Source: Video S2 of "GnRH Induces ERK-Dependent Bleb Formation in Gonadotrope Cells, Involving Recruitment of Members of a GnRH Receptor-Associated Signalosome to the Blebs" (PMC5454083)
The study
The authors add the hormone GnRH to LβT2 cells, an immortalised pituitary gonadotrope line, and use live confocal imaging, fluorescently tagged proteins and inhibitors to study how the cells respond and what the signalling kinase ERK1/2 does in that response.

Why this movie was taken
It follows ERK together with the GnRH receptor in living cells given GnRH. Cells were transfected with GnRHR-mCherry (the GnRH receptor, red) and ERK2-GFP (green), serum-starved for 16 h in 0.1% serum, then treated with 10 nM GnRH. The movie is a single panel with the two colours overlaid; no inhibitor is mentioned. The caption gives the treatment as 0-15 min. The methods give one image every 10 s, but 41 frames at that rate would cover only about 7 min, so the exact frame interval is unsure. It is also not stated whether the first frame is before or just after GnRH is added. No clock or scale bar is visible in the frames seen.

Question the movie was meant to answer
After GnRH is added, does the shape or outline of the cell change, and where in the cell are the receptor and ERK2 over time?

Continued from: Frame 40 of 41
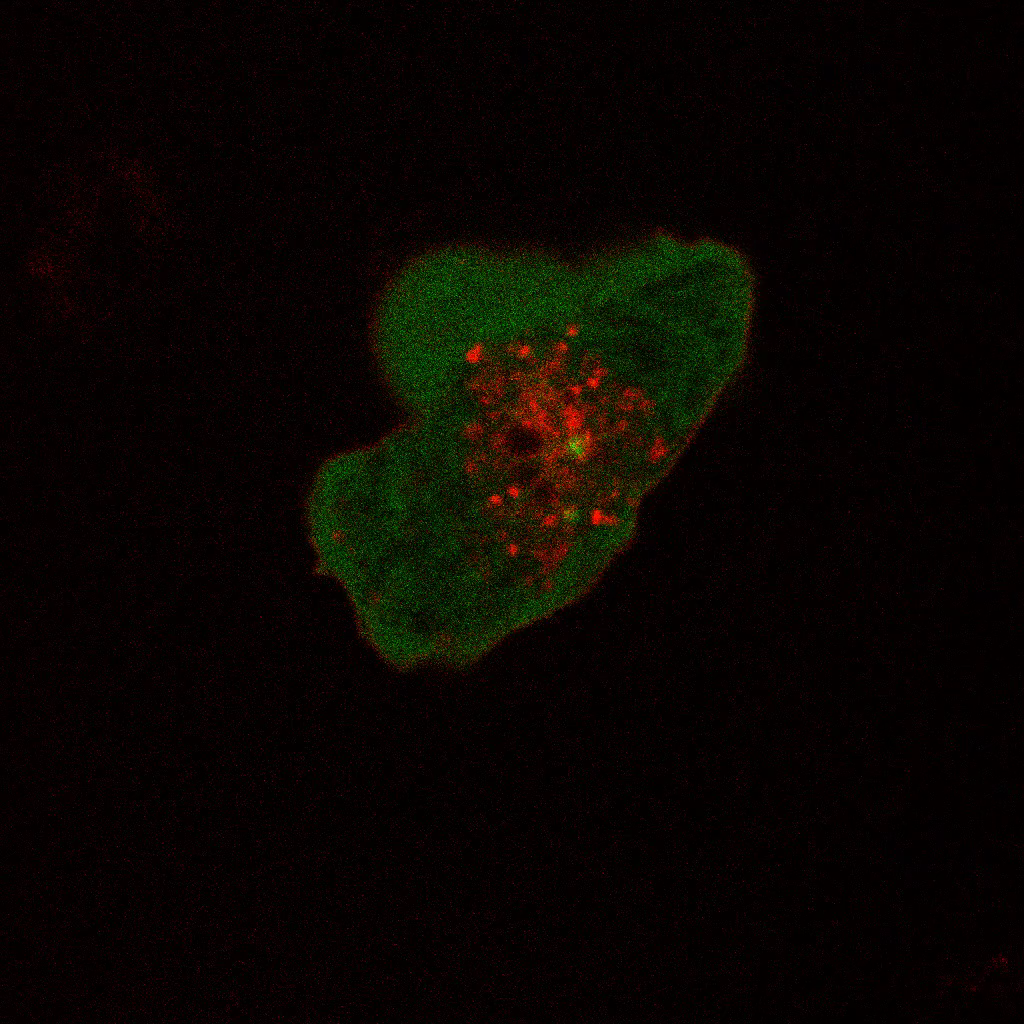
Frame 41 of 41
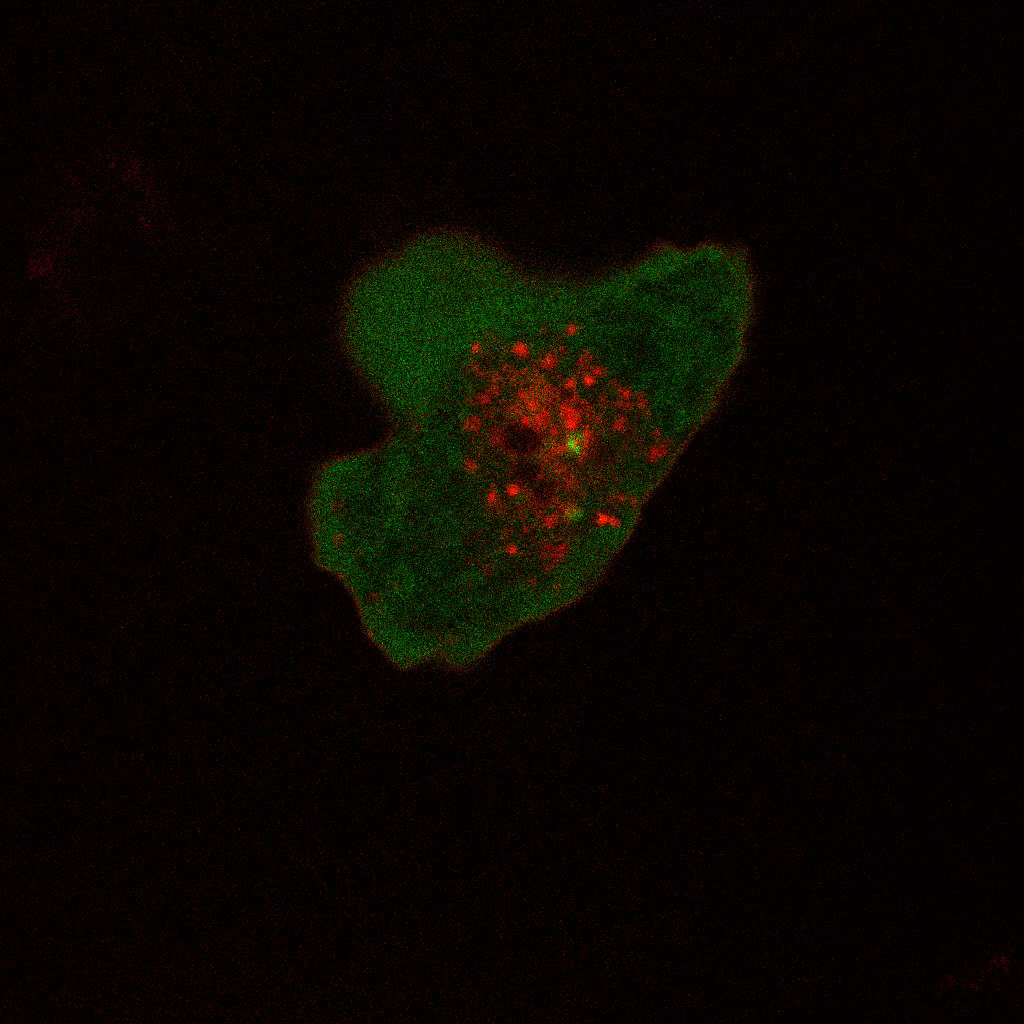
The cell ends the movie still blebbing, with its travelling bleb moving farther from the pole by the clearer nucleus. The dome pushes outward and toward the far pole while the edge behind it sinks into a concave saddle. Its leading margin has now moved almost half the cell's length in the last four intervals. The polar tip turns more angular and the slight swelling on the opposite flank flattens. Recovering actomyosin cortex is probably squeezing cytosol forward, but the notch at the dome's leading base barely moves, so membrane there may still be anchored.

ERK2-GFP fills the dome evenly, and GnRHR-mCherry puncta still stop at its base. The polar nuclear region remains dimmer than the dome, so no nuclear accumulation is shown, and ERK2 location alone cannot report whether ERK is active. Receptor still lines the surface, but the rim is only about half as bright as at the start while the central clusters cover far more area. That would fit uptake, yet no inward stream was seen, and membrane unfolding and a shift in section could produce both. Both ERK2-rich foci persist.

Overall, the outline changes repeatedly while receptor clusters stay largely central. Without untreated or inhibitor controls, this movie cannot assign the blebbing to GnRH or ERK.

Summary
GnRH receptors are known to signal through Gq/11, calcium and PKC to activate ERK and remodel actin. Here a smooth, oval cell (possibly binucleate) begins blebbing by frame 3 and continues to the end. Times below run from frame 1 and span the two possible intervals, 10 s or about 22 s per frame. Large domes stand out by frame 4 (0.5-1.1 min). The cell then repeatedly raises and withdraws blebs, with a quieter spell around frames 19-23 and a new burst at frame 24 (3.8-8.6 min). A huge dome caps one pole at frame 35 (5.7-12.8 min), and a bleb then travels back along the flank until frame 41 (6.7-15 min). Probably actomyosin contraction pushes cytosol under detached membrane, then a rebuilt cortex retracts it.

ERK2-GFP enters every bleb, while most GnRHR-mCherry clusters stay central. The surface receptor rim dims by about a third within frames 1-4 and to about half by the end.

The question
The movie partly answers it. The outline clearly changes: compare smooth frame 1 with frames 4, 13, 35 and 41. ERK2-GFP lies throughout the cytoplasm and fills blebs. The nuclei stay dimmer than the peripheral cytoplasm through frame 16 (2.5-5.6 min). Around frames 17-22 the far nucleus seems to fill with ERK2, but its receptor-free outline shrinks and blurs then, so it has probably left the optical section. No nuclear accumulation is shown, and later frames cannot test it. In HeLa cells given mouse receptor, 5 min of 100 nM GnRH does raise nuclear ERK (PMC3395631), but the cells and dose differ.

GnRHR-mCherry begins as a bright surface rim plus internal clusters (frame 1). The rim starts dimming by frame 2, before blebs appear, while clusters cover about three times more area by frame 22. Uptake is possible, as GnRH can reduce surface mouse receptor (PMC3021717), but membrane unfolding, bleaching of the rim or a shift in section could contribute, and no inward stream was seen.

Causation is unanswered: there is one cell, no vehicle or inhibitor control, and uncertain hormone timing. The paper's other GnRH movie shows a second cell blebbing to the end, but small blebs are already present in its first frame and it too has no untreated period to compare. ERK2 location does not report its activity.

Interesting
1. One bleb travels from pole to flank (frames 37-41), its leading margin moving almost half the cell's length in four intervals (40-90 s). Membrane may detach ahead while cortex recovers behind. I am confident of the movement, less of the mechanism. Image F-actin, myosin II and a membrane marker, with ROCK or myosin inhibition and vehicle controls.

2. Small ERK2-rich foci persist among receptor clusters. One is already present in frame 1, so it may predate the response; another brightens over frames 17-23, just as round voids come into view beside it. They could be centrosomes, signalling endosomes or aggregates, and focus may explain the brightening. I am confident they persist, unsure of their identity. Test with z-stacks, pericentrin, endosome markers, GFP alone and endogenous phospho-ERK staining.

3. Blebs admit ERK2 but mostly exclude receptor puncta, which stop sharply at the base in frames 39-41. Remnant cortex or crowded organelles may act as a sieve, though rapid inflation could simply outrun vesicles. I am confident of the separation, only moderately of a barrier. Test with differently sized inert particles and cortex markers.

